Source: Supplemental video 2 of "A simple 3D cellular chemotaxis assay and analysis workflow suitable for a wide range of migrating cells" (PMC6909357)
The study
The authors build a chamber from a 35 mm dish and coverslip, embed cells in a collagen I gel about 1 mm thick, add medium with or without a chemoattractant at one gel edge, film near that edge, and track cells automatically with TrackMate in Fiji.

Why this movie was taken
It is an example for MDA-MB-231 human cancer cells. Left, without CXCL12; right, with CXCL12 (50 ng/ml in the video caption; the main text gives 25). Top, unlabelled phase contrast; bottom, the same fields after background subtraction, with detected cells circled and tracks drawn as lines. Line colours distinguish tracks and are not a fluorescent marker. Long tracks are already drawn in the first frame, so lines are not only past movement. The white wedge at right is not explained but presumably indicates the CXCL12 gradient. 4x objective with 1.5x zoom, one picture every 15 min; clock in minutes. The 30 h recording is cropped after 6 h. Scale bar 200 µm.

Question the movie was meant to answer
How do these cells move in collagen with and without CXCL12, and does their movement differ?

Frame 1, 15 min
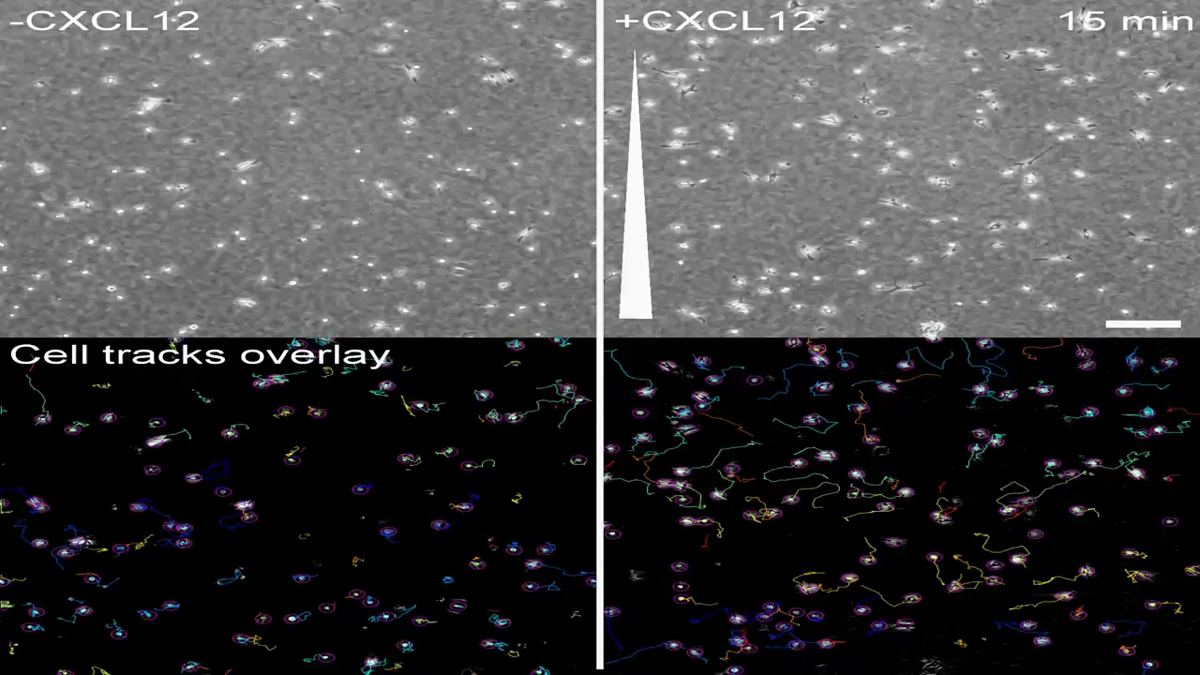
MDA-MB-231 cells, an invasive human breast cancer line, are suspended in a collagen I gel, where moving means squeezing through a fibre mesh. In other work, these mesenchymal-type cells extend actin-driven protrusions, grip fibres through integrins, pull the body forward by actomyosin contraction, and cut collagen with membrane-bound proteases where pores are tight. They also express CXCR4, the G-protein-coupled receptor for CXCL12, which signals through Gi, PI3K and Rac to promote protrusion. CXCL12 could therefore make cells move more (chemokinesis), steer them up a gradient (chemotaxis), or both; the wedge presumably marks increasing concentration toward its wide end. In a similar collagen assay, this line did migrate up a CXCL12 gradient (PMC3711811).

At 15 min both populations are dispersed, mostly as single cells, and mix compact, phase-bright rounded cells with spread ones. Long, thin, phase-dark processes are clearly commoner with CXCL12, although a different focal depth could also reveal them. Each square field is shown squeezed about 1.8-fold along the wedge, which makes cells look turned across it; at true proportions the few elongated cells point both ways, so polarity is not obviously aligned with the gradient. Rounded cells may be poorly attached, dividing, dying or simply out of focus.

The pre-drawn tracks cannot establish movement so far; they span about six hours. They predict longer, winding paths with CXCL12 and no single direction. That would suggest greater motility more readily than guidance, though denser cells and unequal starting shapes complicate the comparison.

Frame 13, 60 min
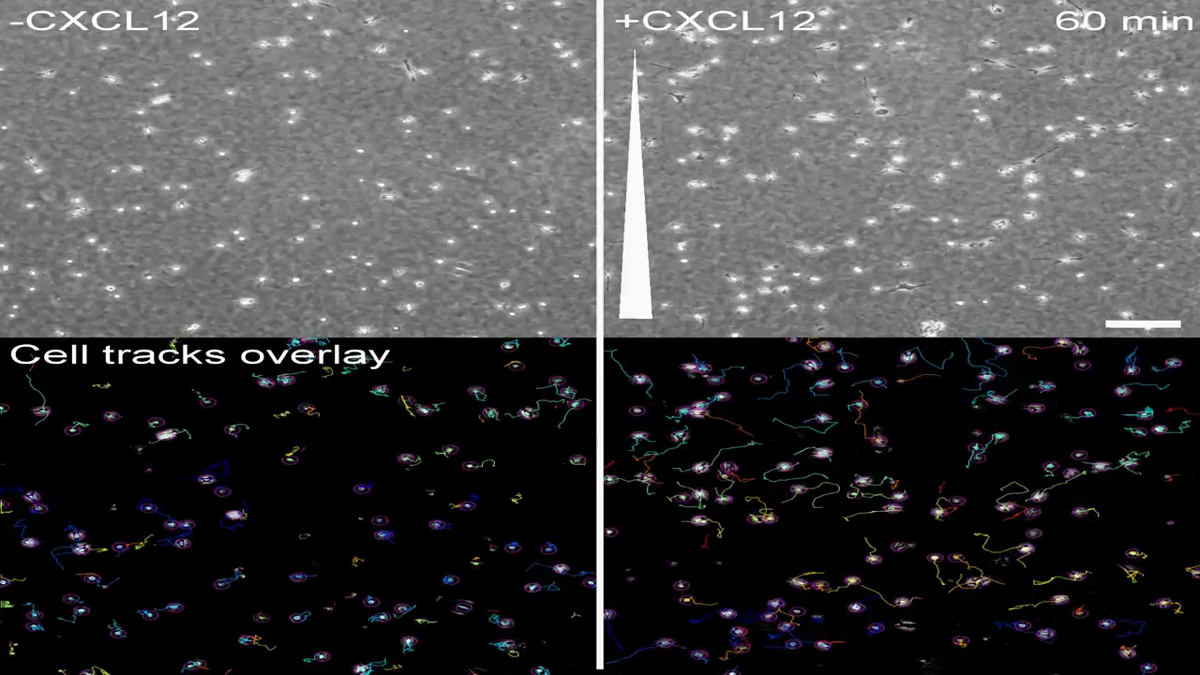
Individual cells in both gels are repositioning and remodelling their shape, but only slowly: over 45 min most shift by less than about a body length, while some cover 20-40 µm. That pace fits mesenchymal migration through collagen, where each step needs a protrusion to grip fibres and the rear to be pulled through the mesh. Without CXCL12, one spread cell with a single process advances roughly 35 µm toward that process and becomes compact and bright, probably by retracting the protrusion and contracting. Mitotic rounding is also possible, but no division is visible. Control cells are therefore motile without added CXCL12.

With CXCL12, more cells move: about 30% of those that can be followed shift by more than 20 µm, against about 15% in the control gel. This is a first sign of chemokinesis, although the gels already differed in cell shape. Some long spindles keep their outline and barely move, so elongation alone does not mean productive traction. The moves do not add up to an advance toward the wedge's wide end. The cells progress along unchanged lines, supporting the earlier reading that these include later movement.

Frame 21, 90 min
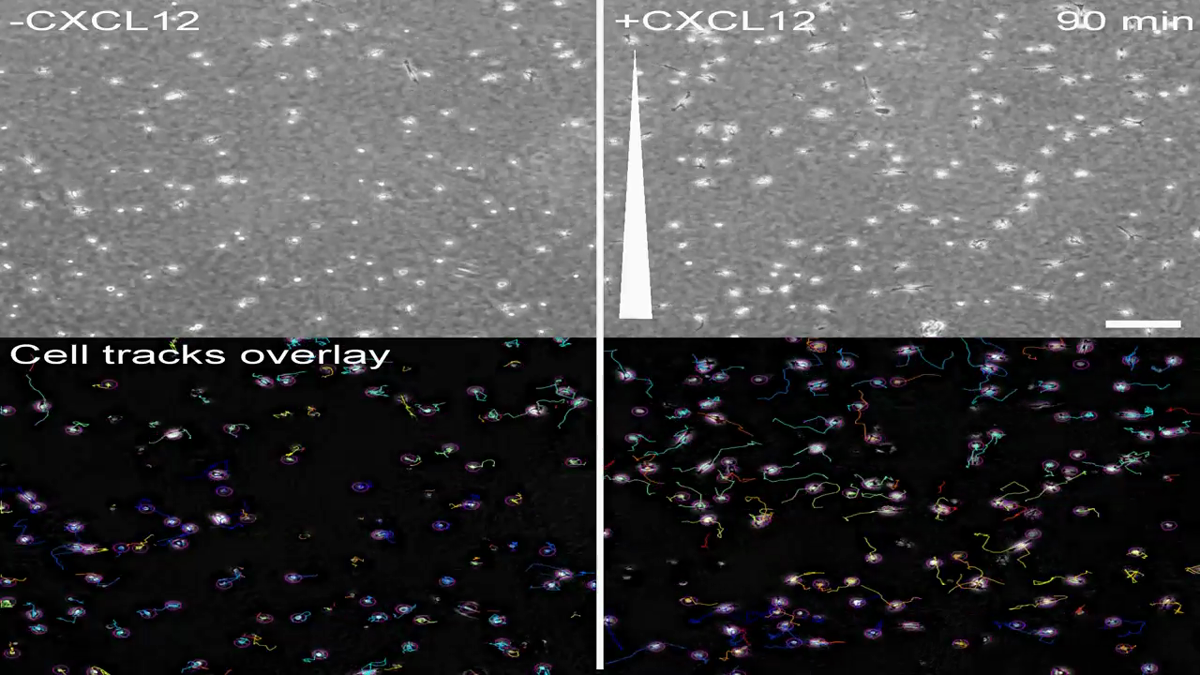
Migration is proceeding in uncoordinated bursts in both gels, with a minority of cells travelling while most adjust their shape in place. Without CXCL12, two neighbours that had been touching move apart in opposite directions, and other cells step 30-40 µm in 30 min, so this reflects each cell's own motility rather than gel drift. Basal Rac-driven protrusion and contractility probably sustain it without added chemokine.

With CXCL12, one very long spindle completes a step. Its thin process, some 85 µm long and unchanged in length until 60 min, is gone by 75 min, and the body is pulled about 60 µm along the process line, ending compact and bright. This fits firm grip at the front followed by sudden release of the rear. The step runs rather more toward the wedge's narrow end than across it, against the presumed gradient. Another branched spindle stays in place while its processes change shape, probably probing fibres without gaining enough traction or releasing its rear.

The travelling cells show no common bias toward the wide end, so guidance remains unsupported. About 19% of CXCL12-exposed cells move more than 20 µm in this half hour, against 8% of controls, which favours chemokinesis.

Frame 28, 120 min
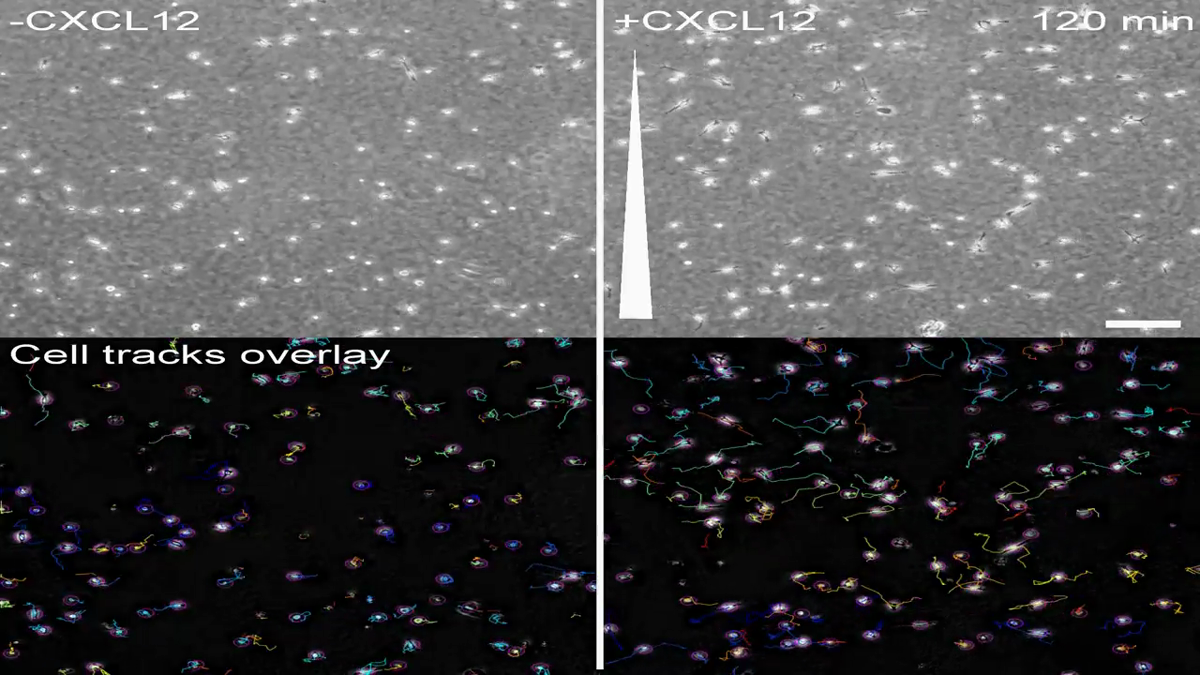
Protrusion and movement remain only loosely linked: over these 30 min many cells reshape while their bodies advance little, and the travellers take short steps in different directions. With CXCL12, a long spindle near the wide end of the wedge thickens, its four dark processes become less distinct, and its body creeps about 20 µm across the gradient. Its adhesions at the two ends are probably pulling against each other, so contraction strains the collagen and yields only a small shift. Several neighbours look spread or branched, which would fit CXCR4-driven Rac activity, but such cells were already commoner here at the start.

Without CXCL12, brief encounters end. Two pairs of cells that had come into contact by about 60 min pull apart, to some 65-85 µm between centres. Both pairs were seen as separate cells at 30 min, so this is parting after contact or overlap, not division. Basal motility therefore persists, including after cells meet.

Cells moving more than 20 µm are still about twice as frequent with CXCL12 (17% against 8%). They share no advance toward the wide end, so stronger motility is supported and guidance is not.

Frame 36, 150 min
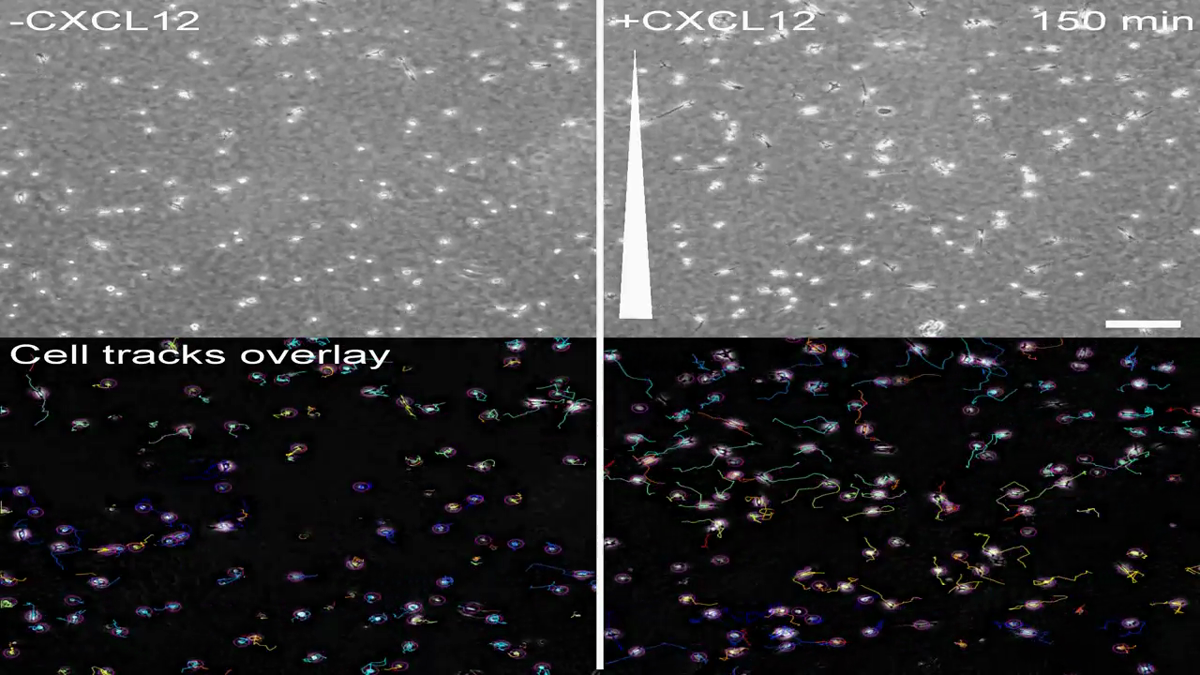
With CXCL12, one cell shows how a migration cycle can end. A long spindle roughly midway along the wedge shortens into a compact, bright body within about 15 min and ends up some 50 µm from where it was at 120 min, mostly across the presumed gradient. Its adhesions probably gave way at one end, letting stored actomyosin tension recoil the process, though tilting out of focus could exaggerate the shortening. By contrast, the long spindle nearer the wide end now holds within about 5 µm, which fits attachment at both ends. Long protrusions therefore build tension, but displacement seems to depend on release.

Nearby, two cells that had met at about 60 min separate. One becomes a spindle lying along the gradient axis, yet its body moves toward the narrow end, so alignment alone does not show attraction to CXCL12.

Without CXCL12, most cells barely shift (median about 3 µm, against 6 µm with CXCL12), although a few still step 25-35 µm in mixed directions. Moves above 20 µm are about three times as common with CXCL12. This favours chemokinesis, with the caveat of unequal starting shapes; guidance remains unsupported.

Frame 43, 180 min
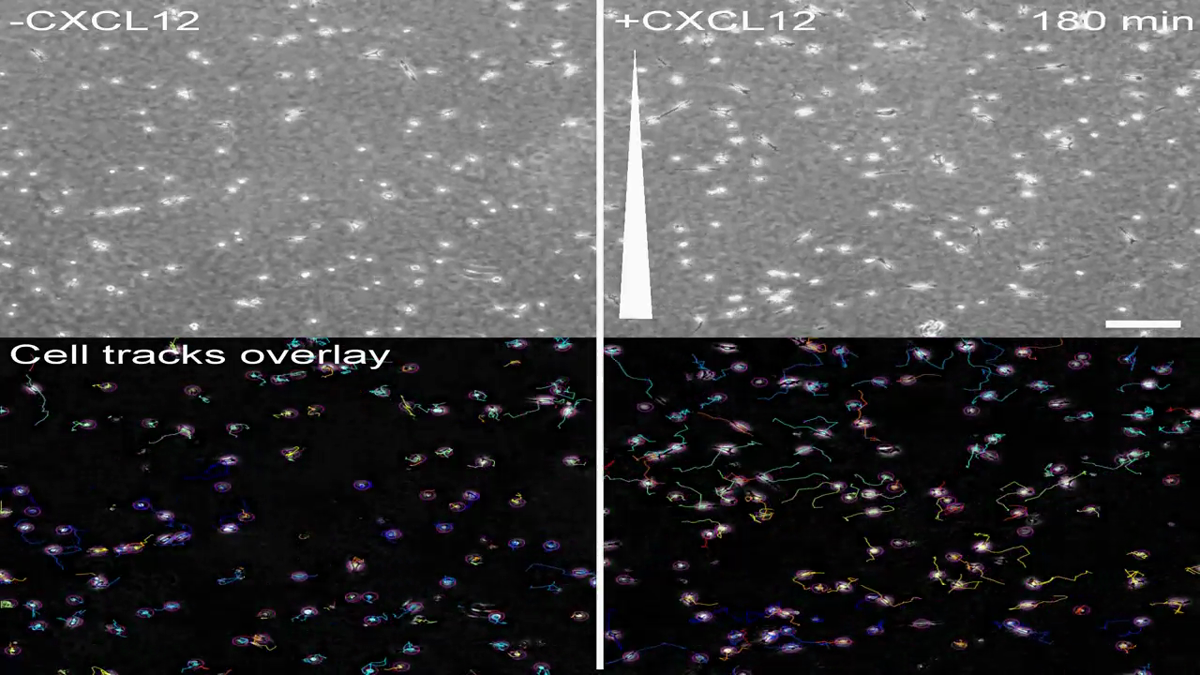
Cells reshape while a minority travels, and in CXCL12 brief encounters account for the most striking change. Near the wide end, within a small cluster, two separate bright cells at 150 min come together into one large bright body by 165 min, which becomes a two-lobed, irregular shape by 180 min. Two neighbours making contact or overlapping in depth explain this better than one cell contracting or rounding for mitosis, since two bodies were visible beforehand.

Nearer the narrow end, a process lying along the presumed gradient is retracted while its body hardly moves. Just beside it, a compact cell lengthens across the gradient. CXCL12 is thus not imposing one stable axis of polarity, perhaps because local collagen grip competes with any chemokine cue.

The long spindle near the wide end remains in place, still consistent with opposing adhesions. Control cells also reshape, but few travel: about 6% move more than 20 µm in these 30 min, against 22% with CXCL12. That adds to the case for chemokinesis. The CXCL12 moves still cancel along the wedge, so there is no shared advance toward its wide end.

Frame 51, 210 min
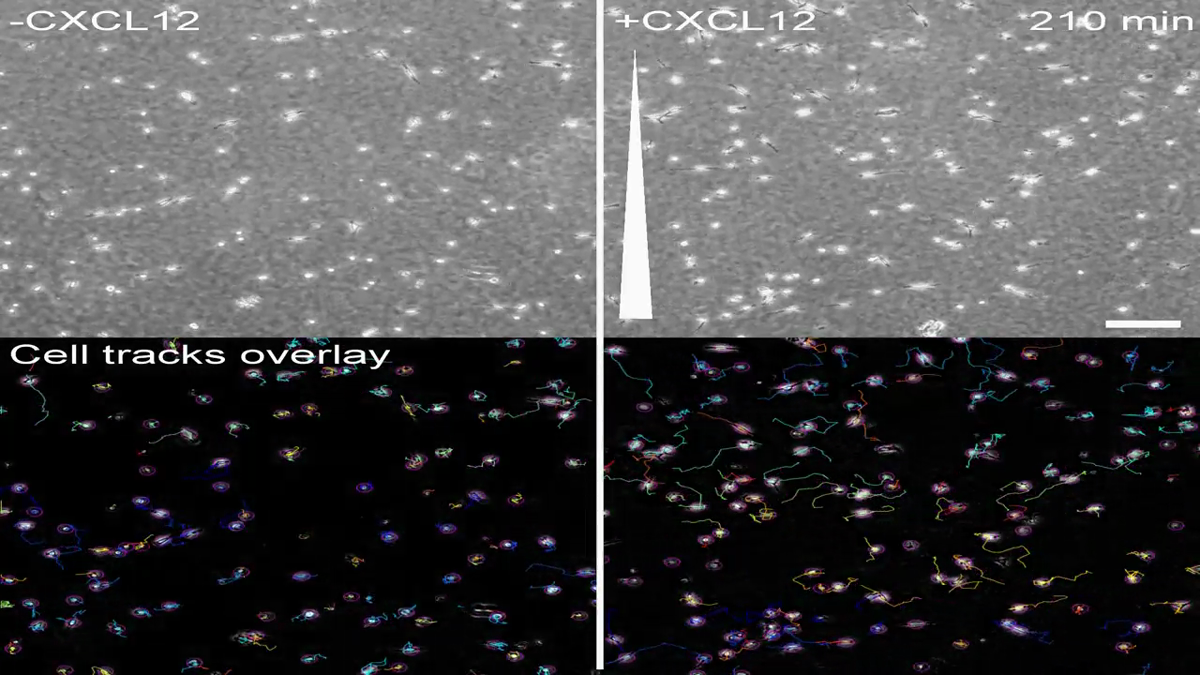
Local contact and cell-by-cell traction dominate, with no common advance along the presumed gradient. In the CXCL12 cluster near the wide end, the two lobes seen at 180 min become two distinct cells by 195 min, as expected if neighbours had overlapped. By 210 min one of them has moved up against a neighbour that stays put, while the other members remain separate. The cells may be pulling on shared collagen fibres or protruding onto one another, but overlap at different depths would look similar, so adhesion is unproven. The nearby long spindle still barely moves, again consistent with attachment at both ends.

Without CXCL12, one compact cell near the middle of the gel draws out a tail while its body hardly shifts, and a spindle far from it travels about 40 µm along its own axis. Elongation with and without movement therefore both occur without added CXCL12.

Such travellers are rarer in the control gel: about 3% of cells move more than 20 µm, against 17% with CXCL12. The speed gain is thus evident across the population. The mean CXCL12 shift toward the wide end is only about 2 µm, too small and brief to count as chemotaxis.

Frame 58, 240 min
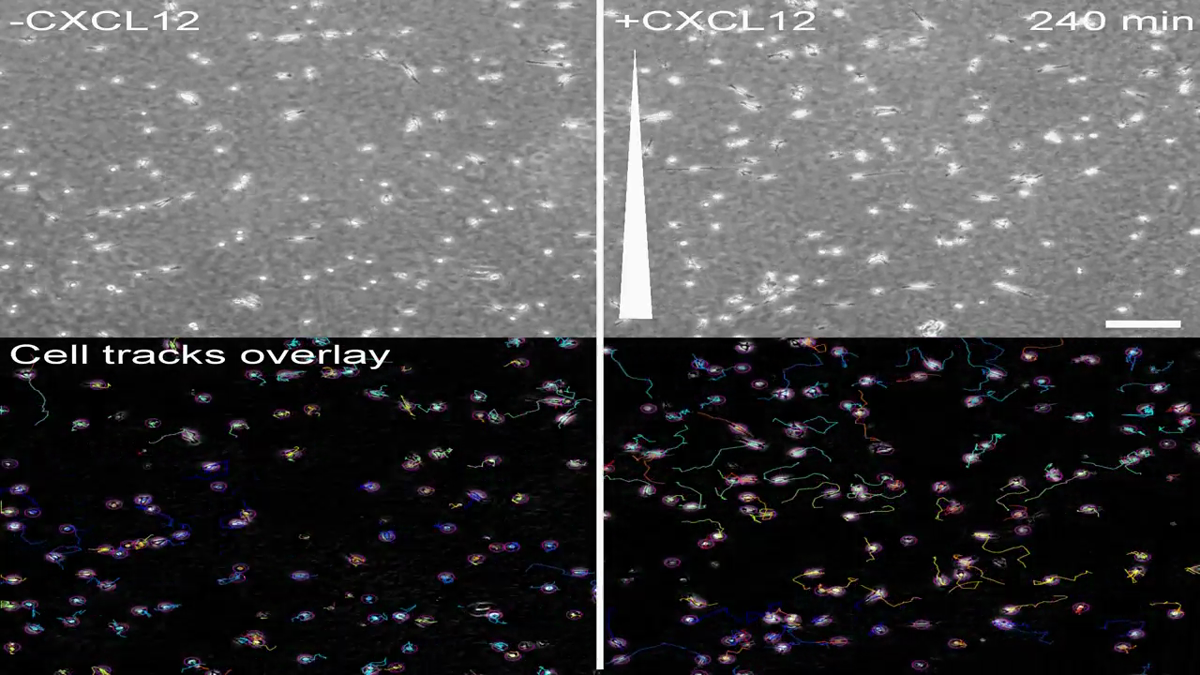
Cells are meeting and lining up as they extend. With CXCL12, beyond the long anchored-looking spindle, a spread cell that has been closing on a small rounded neighbour since about 60 min is now in line with it, and the two read as one oblique spindle about 120 µm long at 240 min. The length therefore comes at least partly from two bodies joined end to end or overlapping in depth, as well as from a thin process extending at one end. The first spindle stays in place, still consistent with opposing attachments.

In the small cluster near the wide end, several members stretch into spindles with thin processes, and some lie nearly tip to tail by 240 min. They may be following the same collagen fibres, but the matrix is not visible.

Without CXCL12, two neighbours near the middle of the gel come together into one elongated bright group as one of them moves about 30 µm, so such encounters need no added chemokine.

About 19% of CXCL12-exposed cells move more than 20 µm in this interval, against 5% of controls, which again supports chemokinesis. Neither population advances together toward the wide end's level, so guidance remains unsupported.

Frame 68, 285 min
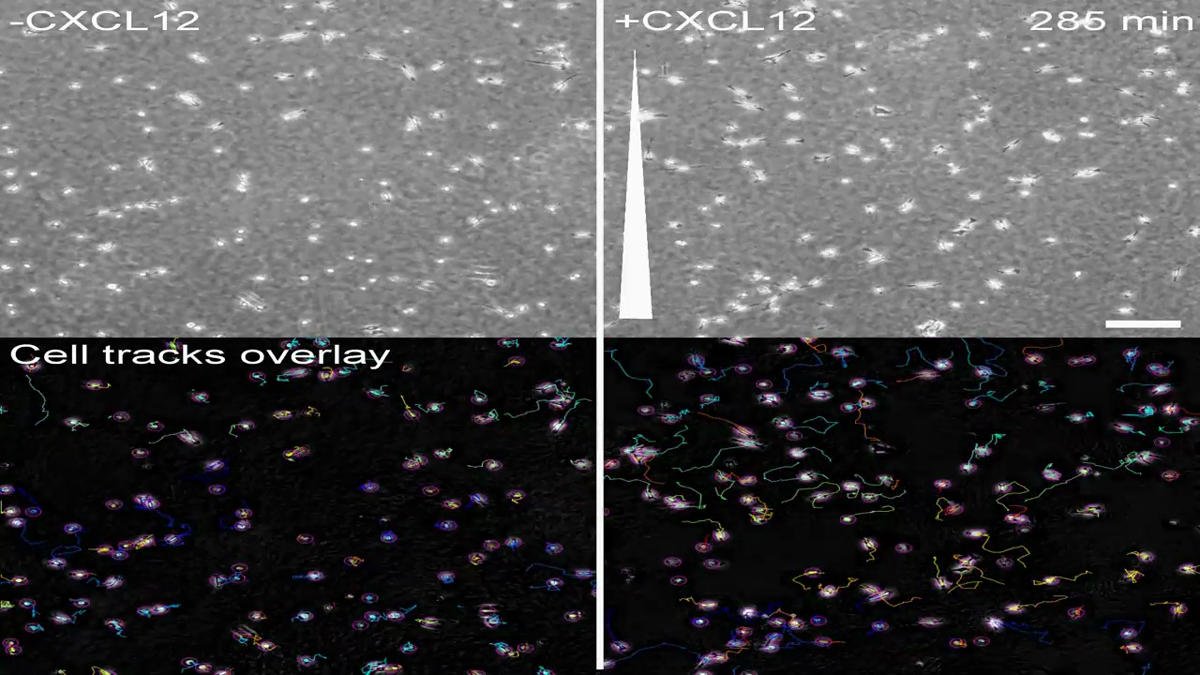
Contraction and release now follow some of the earlier extensions. With CXCL12, the oblique pair beyond the long anchored-looking spindle shortens quickly: its outline is already much shorter at 255 min and compact by 270-285 min, displaced roughly 40 µm, mostly across the presumed gradient. The far process has probably lost its grip, so actomyosin could pull the mass together, although tilt in depth or one cell sliding over the other could exaggerate the change. I can no longer tell the two bodies apart. The long spindle nearby still barely moves, as expected if neither end lets go.

The small cluster near the wide end both loosens and lines up: one cell starts to leave its edge, while others form an oblique row bridged by thin dark processes. Shared fibres could guide the row, but I cannot see the matrix.

Without CXCL12, the close pair keeps a bent, oblique arrangement until about 270 min, then straightens along the gel's long axis of the presumed gradient within 15 min without becoming shorter.

Neither population advances together, so guidance remains unsupported. Over these 45 min about 20% of CXCL12 cells and 11% of controls move more than 20 µm.

